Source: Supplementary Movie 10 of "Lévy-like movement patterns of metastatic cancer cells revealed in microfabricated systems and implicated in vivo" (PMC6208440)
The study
The authors film cancer cells of high and low metastatic potential moving along narrow adhesive lines and analyse the statistics of their paths: how long a cell keeps going one way before it reverses, and how displacement grows with time. They also inhibit or knock down proteins that act on the actin cytoskeleton and ask whether the way of moving changes.

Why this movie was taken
It belongs to the inhibitor series on MDA-MB-231 human breast cancer cells, a highly invasive line. Here the cells are treated with blebbistatin, an inhibitor of myosin II (10 µM in the matching figure; the dose for this movie is not stated separately). The grey horizontal stripe is a 20 µm wide laminin-coated glass track; the dark areas above and below are gold coated to prevent cell adhesion. Transmitted light (the methods give phase contrast, 10x objective), no fluorescent marker. One panel, no printed clock or scale bar; the track width gives the scale. Methods state one frame every 3 min; movie length is given as 12 h.

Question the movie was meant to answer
How does a cell move along the track when myosin II is inhibited?

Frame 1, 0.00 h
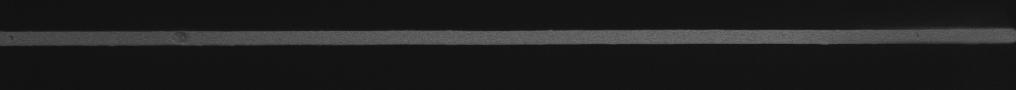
An MDA-MB-231 cell on this track is effectively a one-dimensional migrator: integrins can grip laminin on the 20 µm stripe but not the coated gold beside it, so the cell can only advance, pause or reverse. Normally, actin polymerisation, largely Arp2/3-driven, pushes a lamellipodium forward while new adhesions anchor it. Myosin II pulls on actin filaments, driving retrograde flow, loading adhesions and helping the rear detach; by concentrating contractility at the back, it also helps keep front and rear distinct. Blebbistatin holds myosin II in a state that binds actin weakly, leaving polymerisation machinery largely able to work. The experiment therefore asks whether protrusion alone can carry the cell, and how losing contractility alters the length of its runs and its reversals. In other cells, such inhibition often leaves long, poorly retracted tails, though effects on speed depend on adhesion.

At the start, most of the track is unoccupied, including the enlarged stretch. One compact body, about as long as the track is wide, lies toward one end and is probably the cell, with no long tail or broad lamellipodium resolved. It shows no clear polarity, and a single frame cannot reveal whether it is moving or how strongly the drug has acted.

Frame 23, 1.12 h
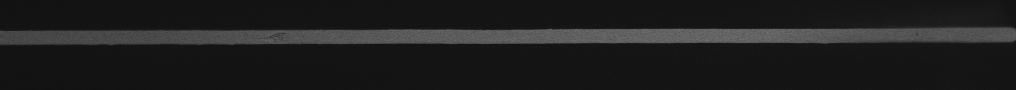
The cell moves in one direction along the laminin, which confirms that the compact body is the cell, but its pace is uneven. Its body covers roughly 135 µm, nearly seven track widths, in 1.12 h, about 2 µm/min on average: near 2.7 µm/min at first, down to about 1.5 µm/min between 0.4 and 0.9 h, then rising again, with no reversal. If blebbistatin is acting fully, strong myosin II contraction is not needed for this run: actin polymerisation at the front, coupled to laminin through integrins, probably supplies the drive.

Polarity is now readable. The cell shows a curved leading margin around 0.76 h, and from about 0.9 h it draws out into a smaller, tapered body with a thin process trailing behind by 1.12 h. Following the cell over many frames, a faint transverse margin lies about 28 µm ahead of the body's centre and none behind, probably the edge of a thin lamella. The slow phase and the tail together suggest that the rear held on while the front kept going. That fits weakened rear retraction, with adhesions releasing late, but untreated migrating cells also form tails, so it is not proof of the drug effect. One uninterrupted run cannot yet show whether persistence has changed.

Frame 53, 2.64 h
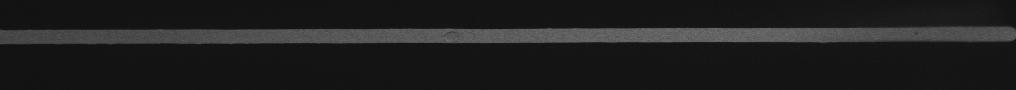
The cell frees its stretched rear and surges forward, then settles into an even run in the same direction. The tapered, tailed shape persists to about 1.3 h and gives way by 1.37 h to a compact body with an arched leading margin; over the same quarter hour, 1.27 to 1.53 h, the body moves at about 4 µm/min, the fastest step so far. Speed then eases to about 2.4-2.7 µm/min. In all, the body advances about 245 µm, some twelve track widths, in 1.5 h.

The timing suggests one stretch-and-release event: adhesions at the back probably let go, and tension stored in the stretched cell helped bring the body up toward its front. The faint leading margin fits this, lying about 30 µm ahead of the body's centre while the cell is tailed and about 23-25 µm ahead afterwards. With myosin II inhibited, that tension could come from membrane and cortex pulled by the advancing front, although residual myosin activity is possible.

No long tail is resolved afterwards, so the rear now keeps up, which weakens the hint of lasting impaired retraction. A broad, steady actin-driven front could also sustain polarity by suppressing a competing front at the rear.

Far behind, a faint slender structure extends onto the track between 1.37 and 2.14 h, then is no longer resolved. It may be another cell's process.

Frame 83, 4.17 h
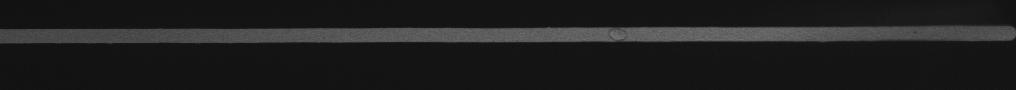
The cell keeps the same polarity and glides on without reversing, now about 4 h into a single run. Its body advances roughly 235-240 µm, about 2.6 µm/min, while a speck fixed on the track stays put, so this is migration and not stage drift. Speed dips to about 2.2 µm/min around 3.3 h, then returns to about 2.7. The slowing noted earlier was therefore a fluctuation, not a progressive loss of drive.

The body stays compact, changing between rounded and obliquely oval, with no long tail resolved. Protrusion, adhesion and rear release therefore remain balanced, without the stretch-and-snap cycles expected if the rear were sticking. Fish keratocytes can also glide with myosin II inhibited, driven by actin assembly and membrane tension; something similar is probable here. Weak contractility may even favour persistence by leaving the established front unchallenged, but untreated cells are needed for comparison. The track's end, some 570 µm ahead, will challenge that polarity.

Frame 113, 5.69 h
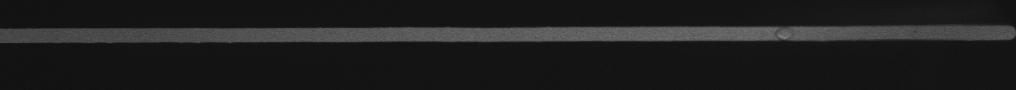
The cell keeps gliding in its original direction with no reversal, and its motion is now strikingly even. The body advances about 235 µm in 1.5 h, and every 15-minute step gives nearly the same speed, close to 2.6 µm/min. Actin assembly at the front, adhesion turnover and rear release therefore seem to be in a steady state. Stick-slip movement lasting only a few minutes could still average out at this sampling.

The body changes shape without changing pace: it is small and round, off the track's midline, at 5.44 h, then broader with a wedge-like bright region at 5.69 h, still with no long tail resolved. Over the whole interval a faint transverse margin stays about 25 µm ahead of the body's centre, some 10 µm beyond the body's own edge, with nothing comparable behind. It is probably the edge of a short, thin lamella that carries the body, so that rounding or tilting of the body does not disturb the drive.

The run has now lasted 5.7 h and covered roughly 850 µm. About 330 µm of track remains, some two hours at this speed.

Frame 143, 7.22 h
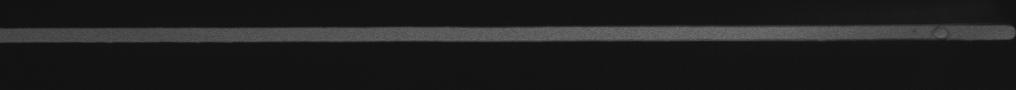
The cell keeps gliding toward the track's end with no reversal, so its original front still dominates after more than 7 h with myosin II inhibited. Its body advances about 225 µm, averaging roughly 2.4 µm/min. One slower step, about 2.1 µm/min just before 6.2 h, is followed by recovery to about 2.5. As with the earlier dip, actin-driven protrusion or adhesion turnover probably fluctuated briefly without polarity being lost.

The cell passes over a small dark speck on the track around 6.97 h and leaves it in place, without visibly slowing. The speck may be a flaw in the substrate or firmly attached debris. The body stays compact, with no long tail, so rear release still matches the advance.

About 105 µm of laminin remains, and the approaching end has not yet slowed the body. That is expected: the faint leading margin runs only about 25 µm ahead of the body's centre, so the probable lamella still has some 80 µm of laminin in front of it. A cell of this kind can sense the boundary by contact only when it is nearly there.

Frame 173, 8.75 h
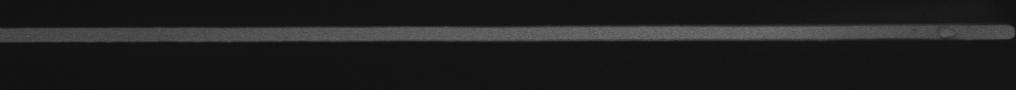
The cell reverses for the first time, and it does so at the end of the laminin. The run of nearly 8 h was therefore ended by the boundary, with no spontaneous loss of polarity seen. After a brief dip to about 2 µm/min, the body advances at nearly 2.8 µm/min between 7.47 and 7.73 h. It slows from about 7.8 h, rounds up in the curved tip at 8.0-8.1 h with its centre about 12 µm from the edge, is moving back by 8.2 h, and has regained about 2.5 µm/min by 8.5 h.

The slowing begins when the body's centre is about 25 µm from the edge, just where the leading margin followed earlier would meet gold. Probably the lamella then found nothing for integrins to hold, stalled and lost its dominance while the body caught up behind it. Rac- and Arp2/3-driven protrusion could then build a front at the former rear. Alternatively, the original front may have swung around on the tip; the thin edge is not resolved well enough during the turn to tell.

The body is slowed or stalled for only about 25 minutes, so if blebbistatin is fully effective, repolarisation here does not need strong myosin II contraction. No long tail stays anchored at the tip, so the new rear also releases.

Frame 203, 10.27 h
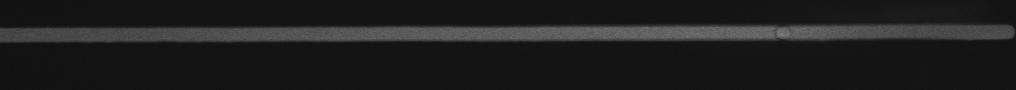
The cell now migrates the other way as efficiently as on its outbound run, so the end reversal rebuilt a complete, stable front-rear axis. Its body covers about 230 µm in 1.5 h, roughly 2.5 µm/min, with no pause or second reversal. The fastest step, about 3 µm/min between 9.00 and 9.25 h, takes it back over the speck it crossed earlier, which stays attached; the other steps are close to 2.4.

The faint transverse margin that ran ahead of the body on the way out now runs ahead of it on the way back, again about 26 µm from the body's centre, with none on the former leading side. This is the most direct sign of polarity reversal: the probable lamella has changed sides and kept its reach. The matching speed suggests that the cell's own actin assembly and adhesion turnover set the pace, with little directional bias from the track. Retracing laminin it has already crossed does not slow the cell either.

At 9.00 h the body is blunt in front and tapered behind, then becomes rounded or oval, with no long tail resolved, so the new rear releases as readily as the old one. Weak contractility therefore still appears compatible with persistent gliding, although drug action itself is not visible.

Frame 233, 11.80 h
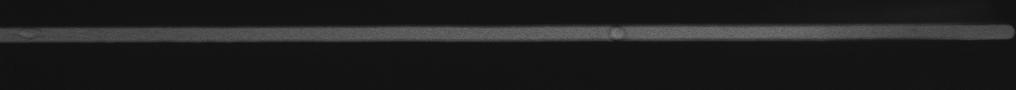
The gliding cell holds its rebuilt polarity through this stretch of the return. Its body advances about 235 µm at nearly 2.6 µm/min, and every 15-minute step falls between about 2.4 and 2.7. It has now returned about 550 µm from the tip without pausing, still compact, with no long tail resolved and with the faint leading margin still about 27 µm ahead of its centre. Actin assembly, adhesion turnover and rear release therefore appear as balanced as on the outbound run. The only reversal seen in nearly 12 h was at the laminin's end.

A second cell enters at the opposite end at about 11.2 h, which makes the earlier guess of another cell's process more plausible. Its small body moves inward at roughly 1 µm/min and lengthens into a spindle, stops at about 11.7 h and has slipped back a few µm by 11.80 h, tapered at both ends. Perhaps its protrusions compete or its rear releases poorly. The cells are still over 800 µm apart, so contact cannot explain the stop. Presumably exposed to the same drug, the two differ in behaviour, so one smooth glider cannot define the blebbistatin effect without population statistics and untreated controls.

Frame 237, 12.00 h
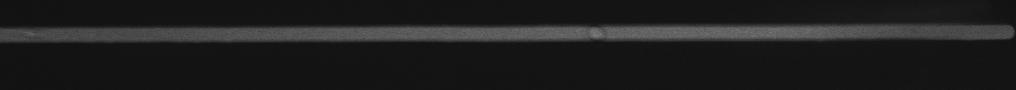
The gliding cell is still on its return run when the movie ends, with the polarity it rebuilt at the track tip intact. Its body advances about 27 µm in 12 min, roughly 2.3 µm/min, in steps that stay similar even at 3 min sampling. This makes large stick-slip jumps lasting several minutes unlikely. The body remains rounded to oval with no long tail resolved, so rear release still keeps pace with the front.

The second cell makes no clear net progress. Its spindle-shaped body loses contrast and becomes a faint streak by 12.00 h, perhaps because it flattens onto the laminin, though slight defocus could contribute.

For the tracked cell, then, blebbistatin treatment is compatible with smooth, fast, persistent gliding, probably powered by actin assembly and adhesion turnover, with one reversal imposed by the boundary. Whether myosin II inhibition changes persistence still requires many cells and untreated controls.

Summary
On laminin bordered by non-adhesive gold, the cell can only advance, pause or reverse. Actin assembly probably pushes a thin lamella forward, integrins anchor it, and adhesions release at the rear. Myosin II normally adds contraction that loads adhesions, helps retract the rear and helps keep front and rear distinct.

The tracked MDA-MB-231 cell moved one way from 0 h to about 8 h, covering nearly 1.2 mm at about 2.4 µm/min. It slowed to about 1.5 µm/min between 0.4 and 0.9 h, stretched out a thin tail, then surged at about 4 µm/min around 1.4 h as the tail disappeared. After that it stayed compact, and rear release kept pace. Brief slowdowns near 3.3 and 6.1 h recovered without loss of polarity. A faint margin, probably the lamella's edge, ran about 25 µm ahead of the body's centre. The cell slowed from about 7.8 h at the laminin's end, was moving back by 8.2 h, and glided about 580 µm back at nearly the same speed until 12 h, with the margin now on the new leading side. A second cell entered at about 11.2 h, became spindle-shaped and stopped at about 11.7 h.

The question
Under blebbistatin treatment, the tracked cell glides fast and persistently, with a compact body, one early stretch-and-release episode and one reversal, at the track's end. The frames at 0, 2.64 and 7.22 h show the outbound run; those at 10.27 and 12.00 h show the return. The frames around 7.8–8.24 h show the turn.

The movie answers the question clearly for this cell but only partly for the treatment. It has no untreated cell and no readout of myosin activity, and the second cell behaved differently. The study's own untreated example (Movie 1) helps: that cell, an elongated spindle, also went mostly one way for some 11 h, but at only about 0.5 µm/min. Beside it, the treated cell stands out by its speed and compact shape more than by its direction. If inhibition was effective, strong contraction is not required for persistent motion or repolarisation. Whether inhibition changes speed or persistence in general needs population statistics; the authors describe the treated cells as ballistic movers.

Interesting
First, the cell began to slow when its leading margin should have reached gold, turned within about half an hour and regained its former speed. A stalled front may lose Rac activity and let the rear become a front, or the front may swing around. The reversal is certain, the mechanism unknown. In the study's movie with blebbistatin plus a Rac1 inhibitor (Movie 12), the cell instead creeps about 100 µm each way with long processes, which fits Rac driving the glide. Higher-magnification imaging of Rac and actin reporters at track ends, with and without blebbistatin, would test this.

Second, after 1.5 h the body rounded, tilted and shifted off the midline without changing speed. A short lamella ahead of it probably carries it, with membrane tension helping release the rear. I am fairly confident that shape and speed are uncoupled in this phase, less so of the cause. Labelled membrane and adhesions, a tension probe and Arp2/3 inhibition would test it.

Third, the second cell stopped over 800 µm away from the first, so contact cannot explain it. Competing protrusions or poor rear release are possible, but its short record makes confidence low. Longer tracking with phospho-myosin light chain staining or traction measurements could relate such differences to residual contractility.

